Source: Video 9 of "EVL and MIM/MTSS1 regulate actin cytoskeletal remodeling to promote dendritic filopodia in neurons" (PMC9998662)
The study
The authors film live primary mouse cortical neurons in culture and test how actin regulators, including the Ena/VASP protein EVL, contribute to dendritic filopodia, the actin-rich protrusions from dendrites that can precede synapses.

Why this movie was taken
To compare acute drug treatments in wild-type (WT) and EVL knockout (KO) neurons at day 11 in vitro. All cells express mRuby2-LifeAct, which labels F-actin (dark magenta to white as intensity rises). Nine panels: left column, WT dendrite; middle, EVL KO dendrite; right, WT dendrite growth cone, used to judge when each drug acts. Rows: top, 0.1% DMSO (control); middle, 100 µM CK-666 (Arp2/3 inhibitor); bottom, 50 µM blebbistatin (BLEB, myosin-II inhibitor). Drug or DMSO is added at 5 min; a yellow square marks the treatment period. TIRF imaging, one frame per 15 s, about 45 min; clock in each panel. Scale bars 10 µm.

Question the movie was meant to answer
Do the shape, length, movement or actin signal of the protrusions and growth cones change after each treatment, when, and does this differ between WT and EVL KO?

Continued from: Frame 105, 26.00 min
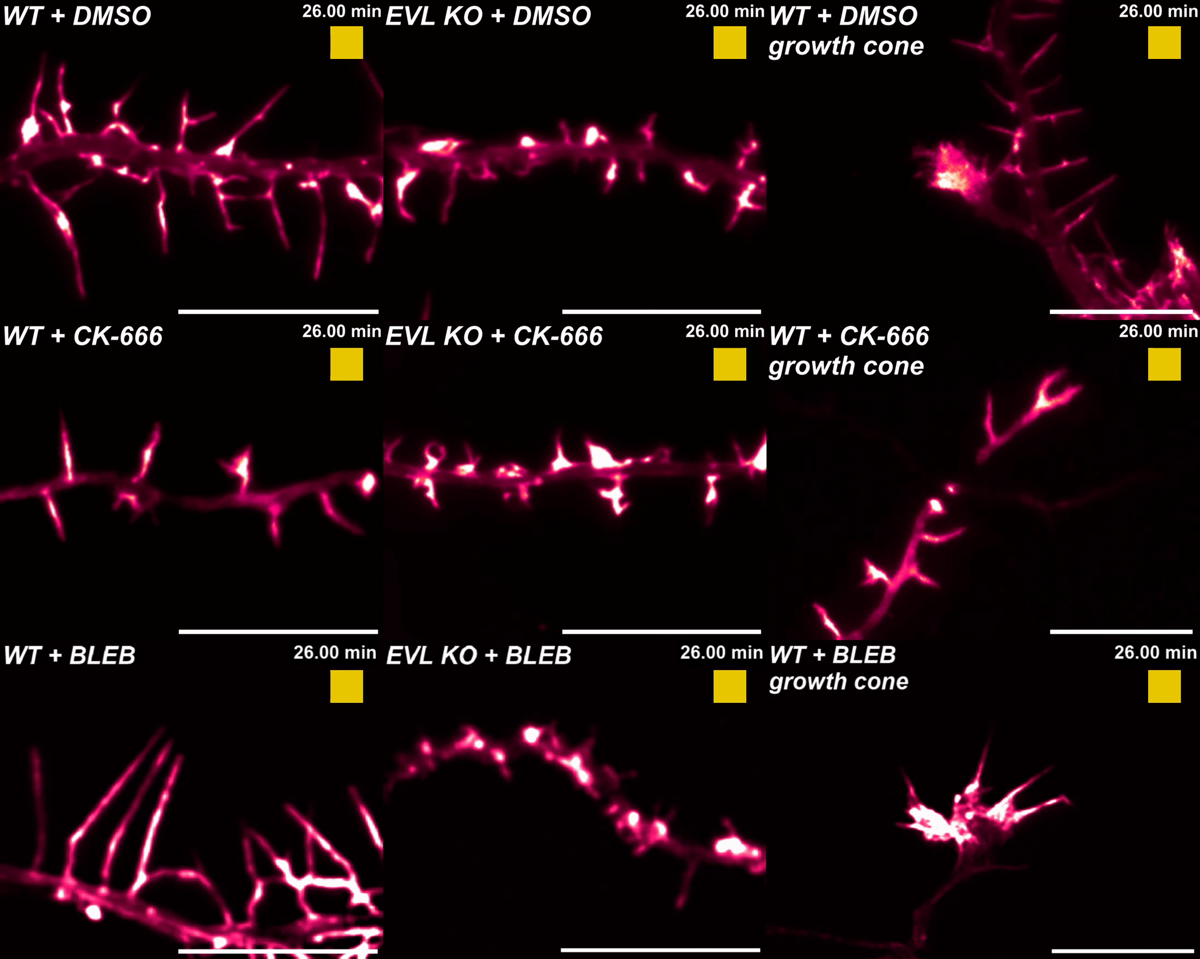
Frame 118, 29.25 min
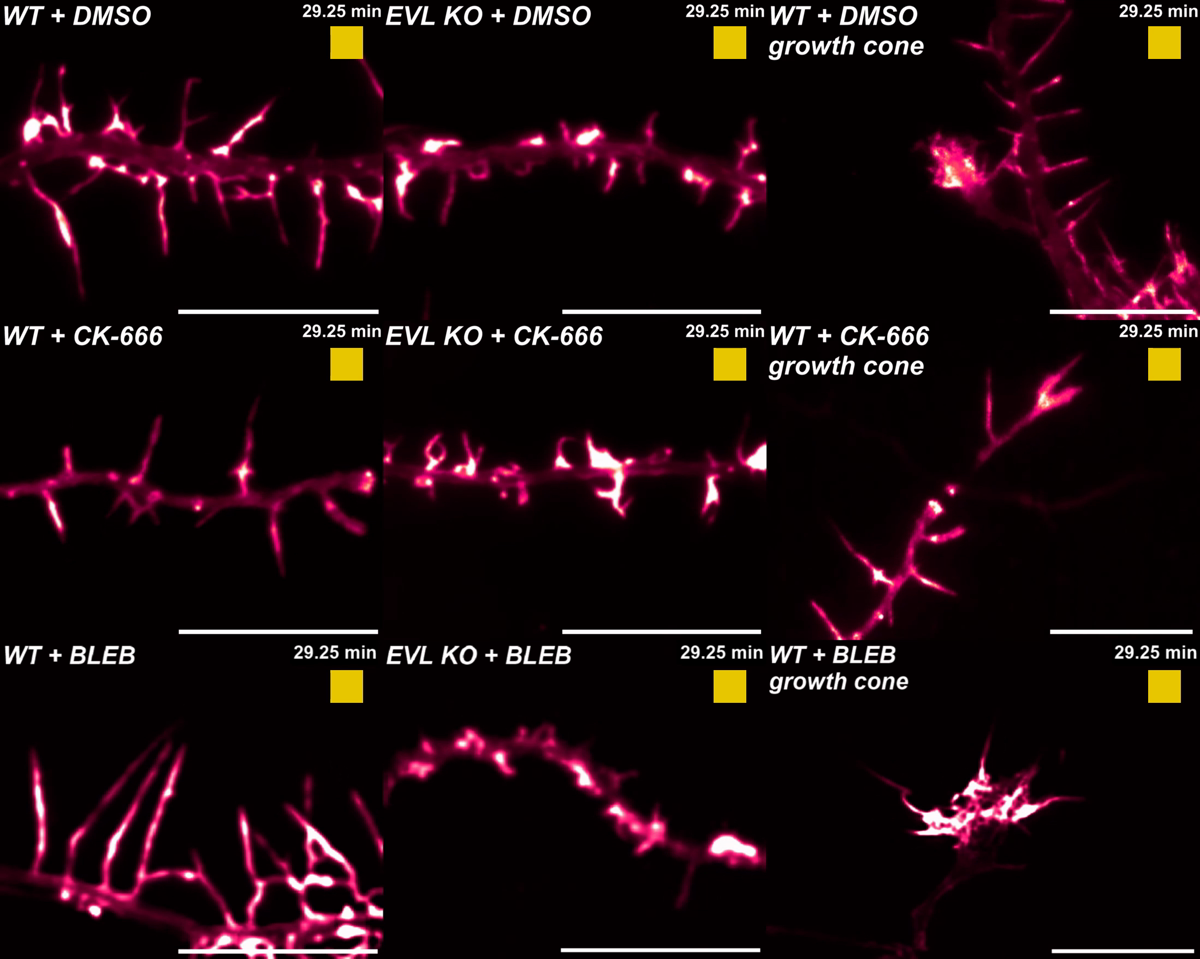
CK-666-treated WT neurons again convert dense actin into a filopodium. The angular stub changes shape and splays sideways until about 27.5 min, then sends out a dim, slender process of 2-3 µm, mostly between 28.25 and 28.75 min, while its base shrinks to a small node. Released filaments or monomers may feed tip assembly. A filopodium across the shaft bends, then straightens about 1.5 µm longer, while the leftmost upper one kinks at 28.25 min and collapses to a stub, so tip assembly and loss remain locally set. The CK-666 cone lengthens its side branch by over 1 µm but does not rebuild its bulb after 24 min of treatment.

EVL KO under CK-666 instead stretches a ring into a taller loop and raises a short arm nearby, keeping its largest clumps: network rearrangement with little linear elongation.

Blebbistatin-treated WT filopodia mostly hold length as F-actin redistributes, one long shaft dimming while another fills. A slender branch appears and partly withdraws. The cone compacts at 28.75 min, then reopens into mesh, so it still cycles.

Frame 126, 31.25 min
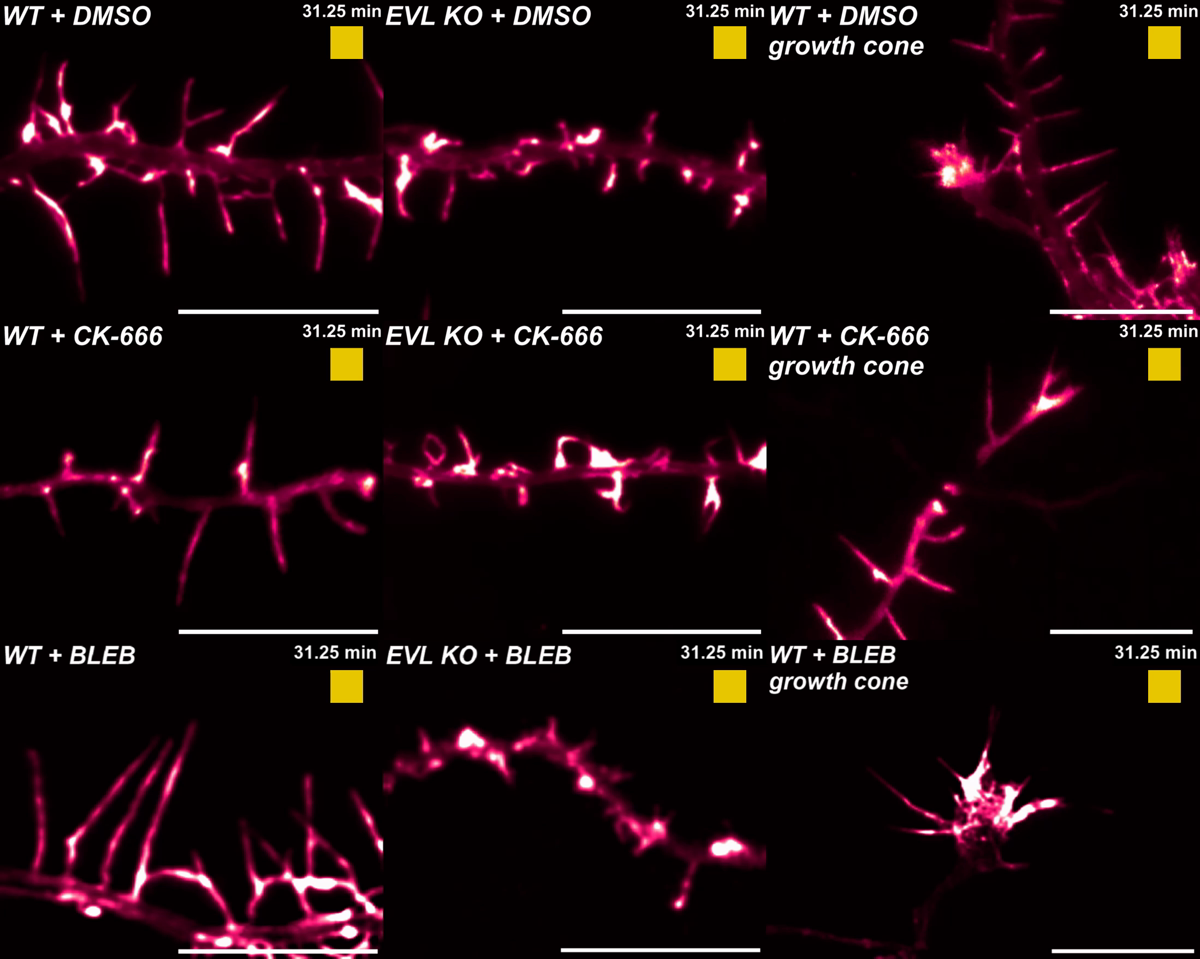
CK-666-treated WT dendrites can still build a long filopodium quickly, and without a visible actin store at its base. A stub of about 1 µm on the lower side grows to nearly 5 µm by 31.25 min, fastest between 30.5 and 31 min. It stays slender and dim throughout, so tip assembly is probably drawing on soluble actin; this weakens my idea that dispersing clumps must feed outgrowth. A lower neighbour loses F-actin with little shortening. The CK-666 cone fills the crotch of its fork but still lacks a bulb.

EVL KO under CK-666 remodels its dense clump into a high arch joined to a neighbouring arm, again favouring loops over free tips. In blebbistatin, a slender KO process gains F-actin along its shaft and at its tip without growing: it has been almost 3 µm long since before the drug. EVL loss therefore does not exclude filopodium-length protrusions, and this one shows no length response to myosin-II inhibition.

One blebbistatin-treated WT filopodium grows about 1 µm as another withdraws. The cone clumps at 30 min, then again sends out radial bundles. DMSO neurons also extend filopodia by nearly 2 µm while their cone compacts.

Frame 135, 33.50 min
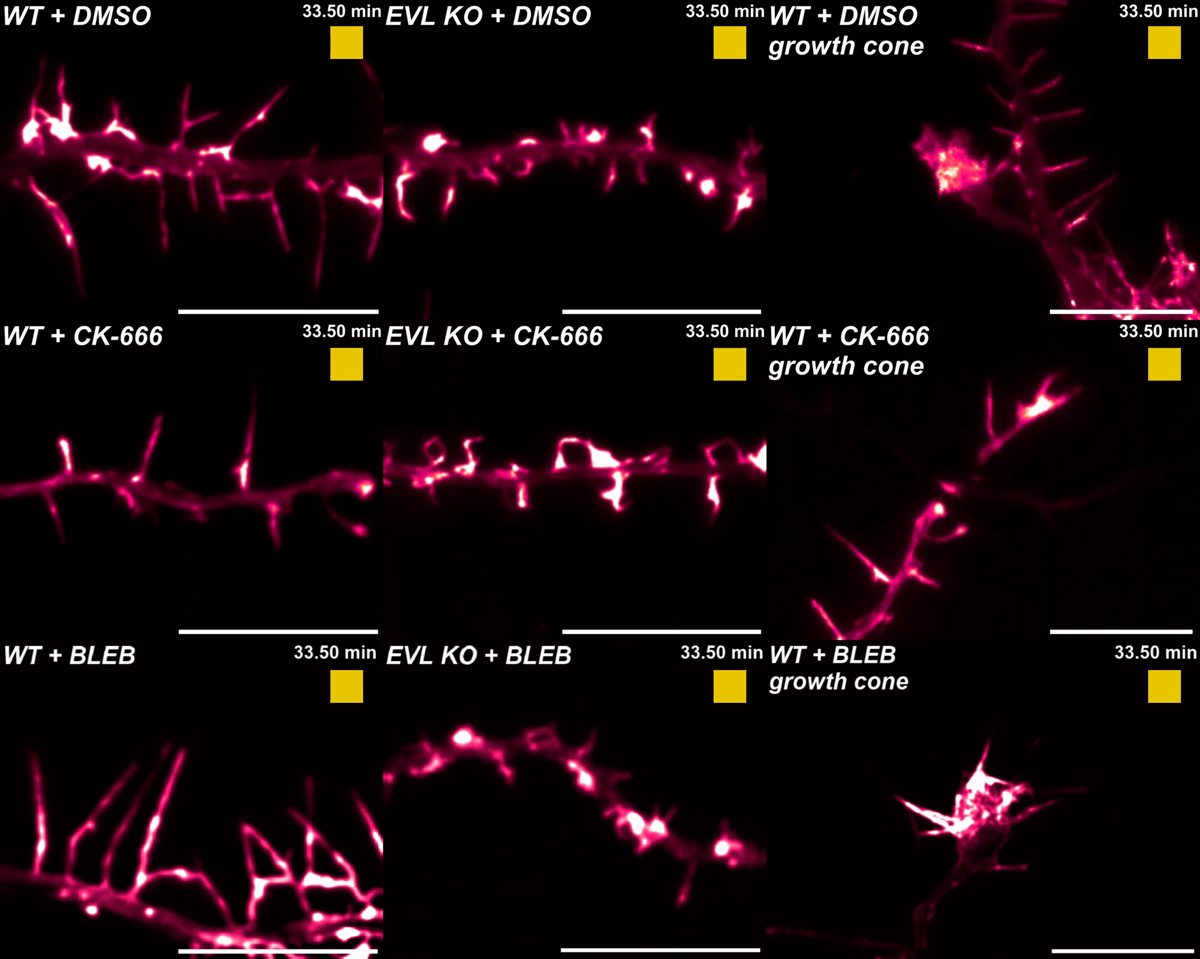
CK-666-treated WT dendrites lose long filopodia as fast as they build them. The nearly 5 µm filopodium that had just grown from a stub shows a gap at 31.5 min, regains a continuous but kinked shaft by 32 min, and is mostly gone by 32.5 min. A short replacement or remnant near its base disappears by 33.5 min. The gap may be the shaft lifting out of the TIRF field, but the final loss fits disassembly, and no F-actin clump remains. Its neighbour retracts over 1 µm, while a stub across the shaft lengthens to about 3 µm by 33 min, then shortens as it fills with F-actin.

EVL KO under CK-666 bends another arm into an arch instead of extending a free tip. The CK-666 cone (WT) remains forked without a bulb, gaining a side clump near its neck, whereas the DMSO cone spreads.

In blebbistatin, the longest WT filopodium retracts about 1 µm as its mid-shaft gains F-actin, and nearby branches reorganize into triangular links. The KO process dims but keeps its length. The cone again moves from thin spikes to dense mesh, with thick bundles on one side.

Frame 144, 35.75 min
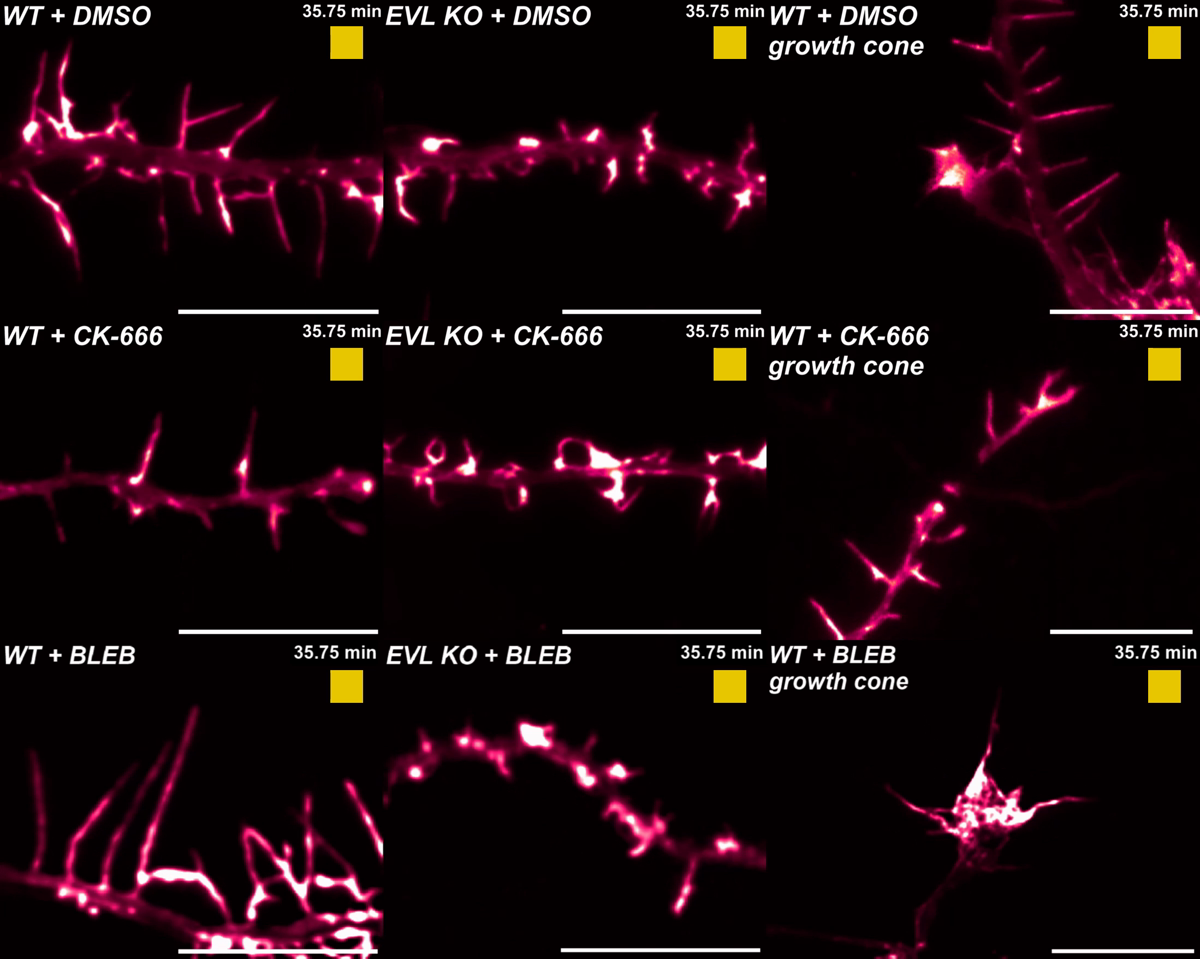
Blebbistatin-treated WT dendrites reverse their last shortening: the longest filopodium regrows about 2 µm, roughly half of it by 34 min, while the dense F-actin on its mid-shaft spreads out. Rapid tip assembly, perhaps helped by weak rearward flow, could explain this, but neighbours barely lengthen, so it remains local. The nearby triangular links open as their dense bases disperse. The cone cycles through clumps, then sends its forward spike out about 3 µm from a triangular base; earlier spikes like this retracted. EVL KO under blebbistatin packs F-actin into its longer process with little growth, and a mesh condenses into a clump.

CK-666-treated WT loses its filled stub by 34 min, and a process below the shaft extends to about 2 µm by 35 min, then shrinks. EVL KO rounds an arch into a ring instead. The CK-666 cone's fork thins without rebuilding a bulb.

DMSO-treated neurons also extend filopodia by 1-2 µm as their cone compacts, so this growth isn't drug-specific.

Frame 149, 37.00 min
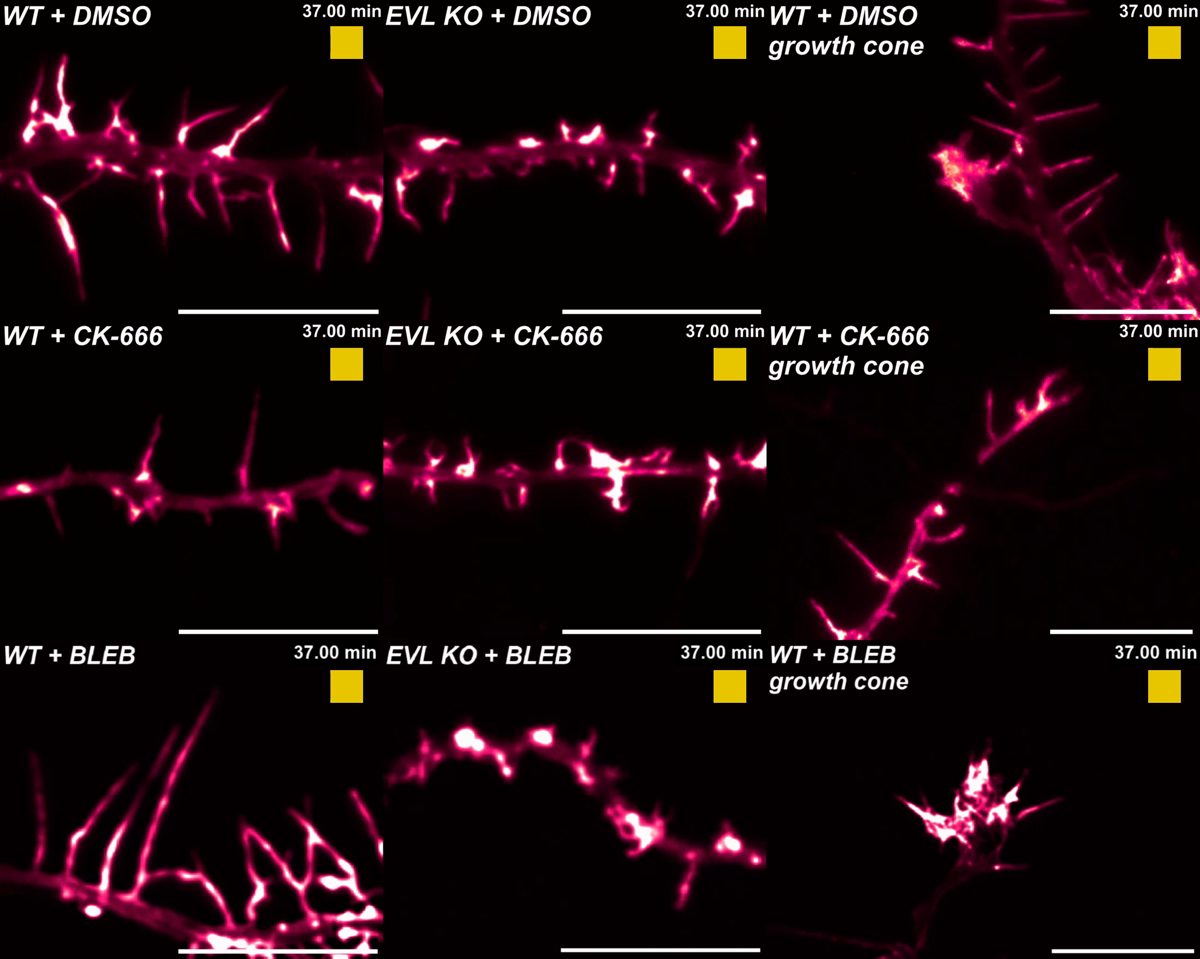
EVL KO neurons under CK-666 can regrow a long linear protrusion from a site that already lost one. The same clumped protrusion whose earlier process collapsed again sends out a dim, slender tip, adding about 2.5 µm mostly between 36.5 and 37 min. This weakens my view that this cell favours loops over free tips. The process keeps its dense base, so soluble actin probably feeds it, with formins or remaining Ena/VASP proteins as candidate elongators; the repeat at one site suggests that elongators stay there. Meanwhile a ring opens and the high arch flattens nearby.

CK-666-treated WT extends one filopodium about 1 µm as its basal spot fades. A lower protrusion flares with F-actin at 36.75 min, then spreads into an angular patch by 37 min. The cone stays forked, whereas the DMSO cone spreads into a ruffled fan.

In blebbistatin, the longest WT filopodium kinks at 36.25 min and straightens without net growth, while the next longest gains about 1 µm and the arch beside them loses F-actin. The cone's forward spike is lost as its actin breaks into lobed clumps, so that surge was again transient. KO clumps redistribute, one enlarging as its neighbour shrinks, without long outgrowth.

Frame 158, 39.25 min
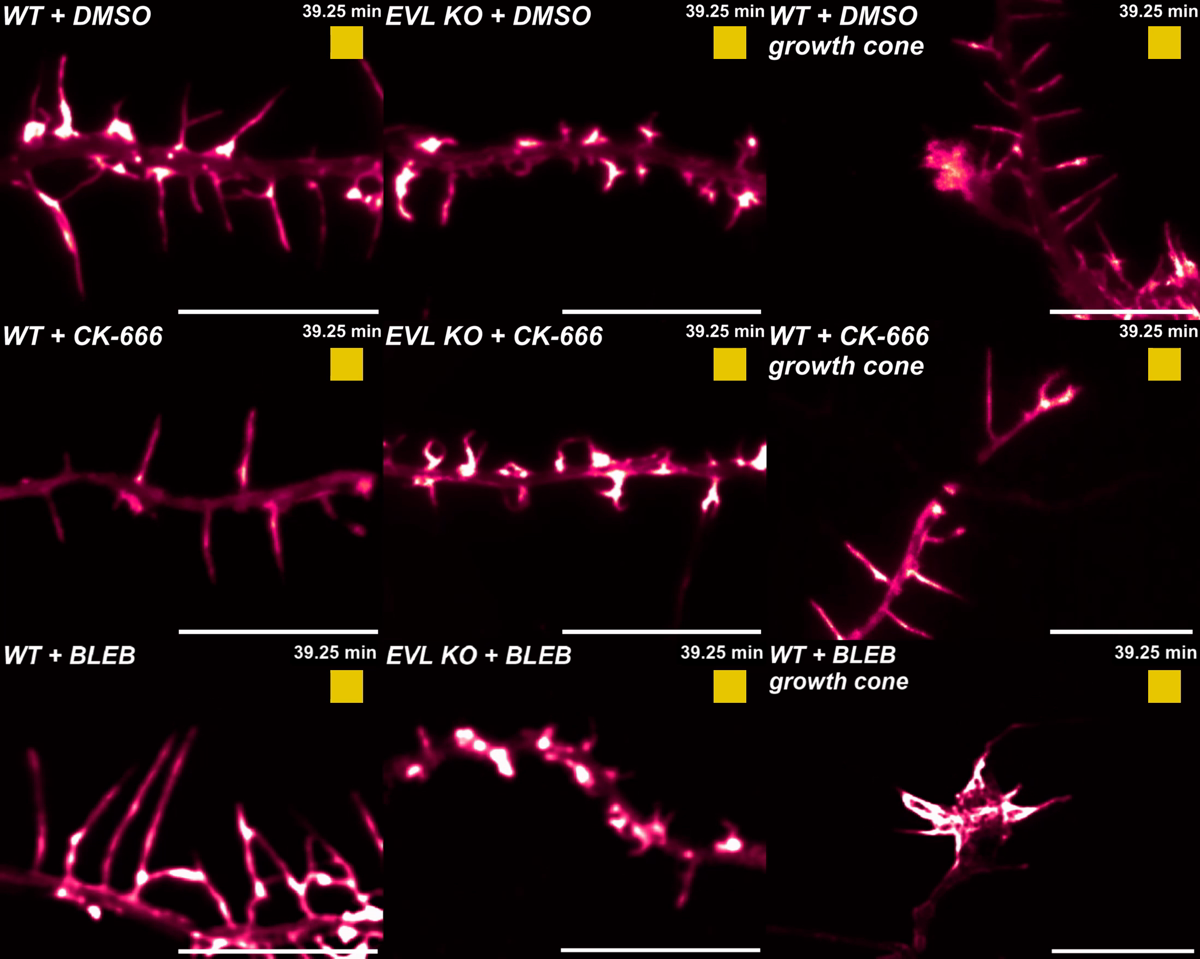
CK-666-treated WT dendrites now trade compact actin for slender filopodia more completely than before. On the lower side, a stub grows about 3 µm, mostly between 37.75 and 39 min. Beside it, the angular patch funnels its F-actin into a thick column by 38.5 min, then into a filopodium over 1 µm longer. Basal actin opposite fades too. Linear assembly is probably outcompeting branched networks, though one upper filopodium retracts about 1 µm and earlier clumps returned. The cone lengthens its side branch by almost 3 µm without rebuilding a bulb.

EVL KO under CK-666 extends its new process another 2 µm by 37.5 min, to over 7 µm and ever dimmer, so long growth without EVL continues, but most neighbours remain looped or clumped.

Blebbistatin again permits opposite outcomes: the two longest WT filopodia reach about 10 µm by 38.25 min, then lose 1-2 µm, while the cone shoots a forward spike out about 5 µm by 37.75 min. Its distal part then bends into a faint thread as thick bundles gather at the cone's sides.

DMSO-treated WT condenses one spiky protrusion into a clump.

